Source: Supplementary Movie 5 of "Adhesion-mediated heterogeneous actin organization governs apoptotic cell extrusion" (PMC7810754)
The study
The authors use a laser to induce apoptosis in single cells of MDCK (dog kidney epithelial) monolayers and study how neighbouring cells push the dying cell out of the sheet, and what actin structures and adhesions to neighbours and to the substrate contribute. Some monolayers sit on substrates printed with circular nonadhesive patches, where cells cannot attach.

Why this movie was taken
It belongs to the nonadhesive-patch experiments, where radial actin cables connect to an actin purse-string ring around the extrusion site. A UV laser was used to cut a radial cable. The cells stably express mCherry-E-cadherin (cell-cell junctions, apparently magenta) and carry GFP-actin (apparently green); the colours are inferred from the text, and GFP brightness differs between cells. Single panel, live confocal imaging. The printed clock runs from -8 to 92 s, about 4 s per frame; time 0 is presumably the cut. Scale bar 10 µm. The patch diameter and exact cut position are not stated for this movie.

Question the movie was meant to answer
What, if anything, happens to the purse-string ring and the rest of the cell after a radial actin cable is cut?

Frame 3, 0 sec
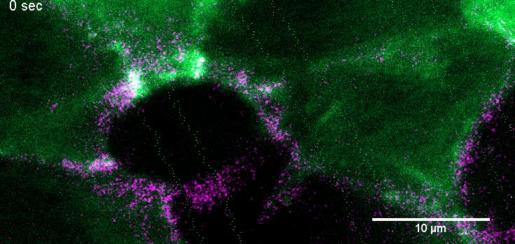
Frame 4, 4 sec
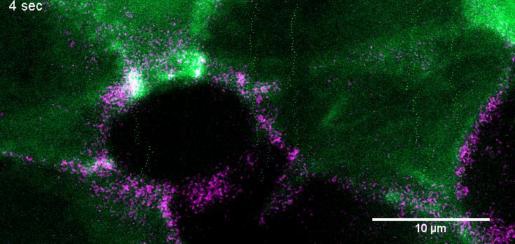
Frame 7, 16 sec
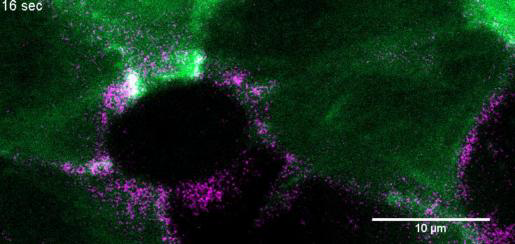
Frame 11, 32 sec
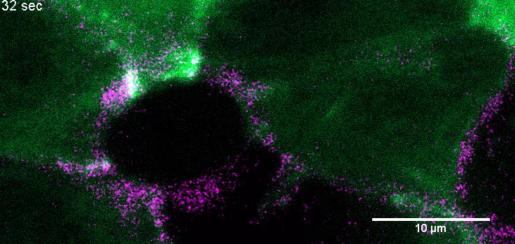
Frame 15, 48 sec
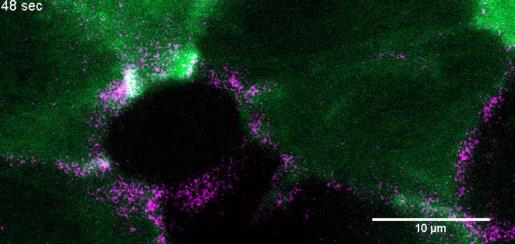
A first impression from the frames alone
One local cut displaces the ring in sequence, beginning at the struck rim and reaching neighbouring ring segments later, without closing the space. Seen: the struck neighbour's rim moves inward within about 4 s of the presumed cut and creeps until about 48 s. The arc's near end and the lower-rim junction begin shifting later and continue after the struck rim has almost stopped, while the cut cell's far junction holds its place. Established: releasing a loaded actin bundle gives fast recoil followed by viscous creep. Inference: the cable pulled outward on the rim, and the junction-linked ring passes the lost load from cell to cell with a delay. The delay is less expected than the recoil; it could reflect junctional slip, viscous drag or an active contractile response. There is one cut, only 8 s of baseline and no control.

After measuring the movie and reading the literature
Cut cable: quick recoil, slow shift beyond
In one movie of one cut, severing a radial actin cable beside a dying cell lets the nearest edge of the gap spring inward within seconds and slow over about 40 seconds, while an actin arc further round the ring moves the same way more slowly and shortens for at least 90 seconds, so the gap shifts sideways without closing; why the slow part happens is untested.

This is one cut in one movie, with three frames before it and no sham. Neighbours of a dying cell on a nonadhesive patch form an actin ring held outward by radial cables; one cable is cut. The first reader saw the near edge jump, other ring parts follow later, and the gap stay open.

Seen: GFP behind the struck rim falls by more than half at frame 3. The rim's junction moves inward 0.59 µm by 4 s and 1.53 µm by the end, as a damped spring with a 14 s time constant. The near end of the bright arc has barely moved at 4 s (0.02 µm), then runs at a nearly steady 0.02 µm/s to 1.75 µm, approaching its own far end: the arc shortens by 1.26 µm, the same direction in all 60 tracker settings. The far junction and the rear on the cable axis stay put. The dark area stays at 80-85 µm²: the right rim comes in and the lower-left rim goes out.

'Sequence' is too strong. The arc may lag by about one 4 s frame; the lower junction shows no lag, and a delayed copy of the rim's curve fits badly for both. The chief difference is slowness. The exposure may itself span frames.

Two results went against my first reading. The lower junction was already moving left before the cut, at 0.013 µm/s, so much of its path may be older drift. And remote parts do not securely outrun the rim: total displacements are 1.72 µm (rim), 1.75 (arc) and 1.86 (lower junction). Overshoot therefore cannot be used to reject a passive relay. The case for a cut-induced slow response now rests mainly on the arc, which reversed direction after the cut.

Untested: cause. The arc may contract against a side that lost its support, relax slowly, or respond to injury of the struck cell, whose GFP falls 40% throughout. The arc's own GFP also falls.

The paper reports the rim recoil at 0.13 µm/s, which this movie approximates (0.105), and rear recoil at 0.07 µm/s, not seen here on the cable axis; its model has radial cables resisting closure. Supplementary Fig. 8, which plots these cuts, was not supplied. Nearest outside work cuts the edge cable at nonadhesive gaps. Left as possibly new: slow shortening of a facing arc and a sideways shift after a radial cut. Repeat cuts, sham exposure, a longer baseline and myosin inhibition would decide it.

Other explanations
1. Passive viscoelastic relay with slow or slightly delayed transfer (reader's reading), about 30%. For: fast near, slow far; arc lag of about one frame; equal total displacement of rim and arc (1.72 v 1.75 µm) is compatible. Against: pure delay rejected; lower E-cadherin patch stops at 0.6 µm while the junction beyond it goes on to 1.6 µm.
2. UV wounding weakens the whole struck cell, so the slow phase is not cable-specific, about 40% as a contributor (overlaps with all cut-dependent readings). For: its GFP falls 40% with no recovery; no sham. Against: far border and rod-like bundle stay; dilution of bleached actin would give the same fall.
3. Movement already under way, about 15% for the arc, about 40% for the lower junction. For: the lower junction's pre-cut 0.013 µm/s. Against for the arc: opposite pre-cut direction.
4. Drift, focus or bleaching, about 5%. Against: far junction static; dimming would move a threshold edge outward, opposite to the rim; rim and lower-junction edge and template measures agree. For: one fading reference patch wandered late.
5. Onset blurred by the exposure: 5 s pulses are given for the myosin-cable cuts and dotted lines, possibly laser-related, span frames 2-4.

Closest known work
PMC7810754 (source, opened): same cut, rim recoil reported. Left over: slow arc movement and shortening, and non-closure with sideways shift, unless Supplementary Fig. 8 shows them.
Nearest other paper: PMC4309897 (opened in passages): laser cut of edge actin cables over nonadhesive gaps gives immediate relaxation of the cell front. Same setting and tool; there the edge cable is cut, here a radial one.
PMC4559901 (opened in passages): single stress fibres retract as Kelvin-Voigt cables over 80 s; same fast phase, single cells.
PMC11518831 (opened in passages): severed bundles in worm spermatheca; four animals kept shortening slowly and were excluded. Similar two phases, in the severed fibre itself.
PMC5665469 (opened in passages): force of the extrusion ring in zebrafish by laser impulse; no radial cut.
PMC9148979 (abstract opening only): epidermis counteracting amnioserosa pull; analogue only.

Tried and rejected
Pure delay: rejected. Remote overshoot of the rim as evidence against a relay: withdrawn after a check. Lower junction as cut-induced follower: weakened, pre-cut drift. Its first vertical track was clipped at the image edge (dy fixed at 1); a shorter box was used in a check. Rear recoil: absent on the cable axis; template motion of the bright corner not confirmed by the border measure, though the border at y=22 does move. Arc threshold edge failed (jumps to -65 px) and discarded. 'FA rod' before the cut and 'leftcell' tracks failed and discarded. Flow field too noisy away from strong texture. Known-shift control recovered shifts within 1 px. Left-cell GFP rise (44 to 56) not interpreted.

